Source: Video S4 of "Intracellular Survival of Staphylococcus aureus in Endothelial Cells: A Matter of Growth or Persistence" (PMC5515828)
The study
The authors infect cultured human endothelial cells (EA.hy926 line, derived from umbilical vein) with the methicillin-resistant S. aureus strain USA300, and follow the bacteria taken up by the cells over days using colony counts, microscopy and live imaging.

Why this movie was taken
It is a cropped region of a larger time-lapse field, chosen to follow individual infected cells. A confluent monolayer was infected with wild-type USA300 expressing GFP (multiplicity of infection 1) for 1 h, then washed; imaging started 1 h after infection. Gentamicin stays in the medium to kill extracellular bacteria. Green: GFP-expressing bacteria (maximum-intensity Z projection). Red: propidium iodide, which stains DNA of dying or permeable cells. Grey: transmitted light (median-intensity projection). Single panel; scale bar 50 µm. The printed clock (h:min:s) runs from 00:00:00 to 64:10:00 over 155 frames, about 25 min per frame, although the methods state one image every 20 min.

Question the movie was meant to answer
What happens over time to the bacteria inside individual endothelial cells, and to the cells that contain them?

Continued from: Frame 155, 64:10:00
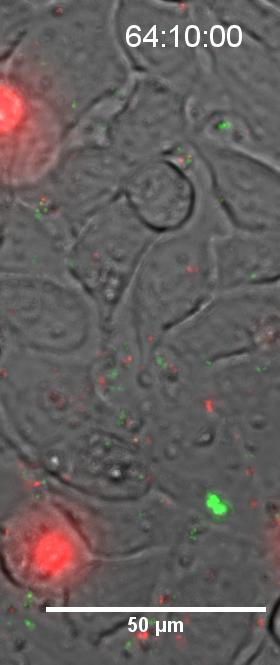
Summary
Endothelial cells take up S. aureus and largely shield them from gentamicin, which kills bacteria outside. The outcome then depends on whether the host restrains growth. At 00:00 one cell held a cluster about 5 µm wide, which dimmed to a minimum near 12:30. The same colony then brightened and reached about 8 µm by 18:45, which suggests multiplication. Its GFP stayed on a plateau from about 18:20 to 25:00 while small groups appeared beside it from 21:40. After 25:25 it declined almost continuously, to about 6 µm by 36:40, 5 µm by 43:45 and a dim 3 by 4 µm by 62:55, when its summed GFP was at most about a tenth of the plateau. Its apparent host excluded propidium iodide throughout. The dim cluster was last seen at the crop edge at 63:45.

Another cell was packed with bacteria by 20:50. A different cell beyond the crop, followed in an overlapping recording, was filled by a colony that grew from about 3 µm at 16:40, and it burst at 43:45–44:10, scattering clumps that later thinned. Several cells without bright colonies also became permeable, around 16:40, 43:45, 48:20 and 63:45. The surrounding monolayer kept moving, a cell divided at 05:50–06:15, and neighbours apparently removed the first corpse.

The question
The movie answers this for one cell and gives a contrast. The tracked host let its bacteria multiply, then stopped them and nearly eliminated their signal without visible leakage (00:00, 18:45, 25:25, 43:45, 62:55). Nearby hosts failed: one became packed (20:50) and one ruptured (43:45–44:10). Their growth during the tracked colony's plateau or decline argues that the difference lies in each cell and not in the medium. A similar course, early growth and later loss, was reported for S. aureus in confluent umbilical vein endothelial cells, where the bacteria stayed in LAMP-1-positive compartments (PMC7714425). Several limits remain. GFP loss can reflect killing, breakdown or lower expression. Glare saturates the bright phase, so sizes then are approximate. No marker separates vacuole from cytosol. Gentamicin can slowly reach vacuolar bacteria during long exposure (PMC5732358), so the host may not act alone. Propidium iodide beside the packed mass at 21:15–22:05 belonged to a separate dead neighbour, so that host's leakage is unproven.

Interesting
Two colonies close to each other went opposite ways: the tracked one fell after 25:25, while the neighbour's grew to fill its cell by 43:45. Bacteria held in different compartments, different starting numbers, or differing host defences could explain it. I am confident of the divergence, and its cause is a guess. A lysosome marker, a cytosol-exposure reporter and a pulse of gentamicin followed by lysostaphin would separate host killing from drug killing.

Cells without bright colonies died near infected ones (16:40, 43:45–49:10, 63:45), at least two after hours of contraction or blebbing. Secreted toxins or lysis products could injure bystanders. Permeability is clear, its cause is not. Compare death rates with uninfected monolayers, toxin mutants and conditioned medium.

The first corpse lost its diffuse stained DNA by 31:15; refractile granules then lay in a contracted cell (36:40) and, as dark vesicles, in a spread one (43:45). Endothelial cells may engulf infected-culture corpses, perhaps taking bacteria with them. I am moderately confident of engulfment, and transfer of bacteria is a guess. Membrane and lysosome markers, with blocked phosphatidylserine recognition, would test it.

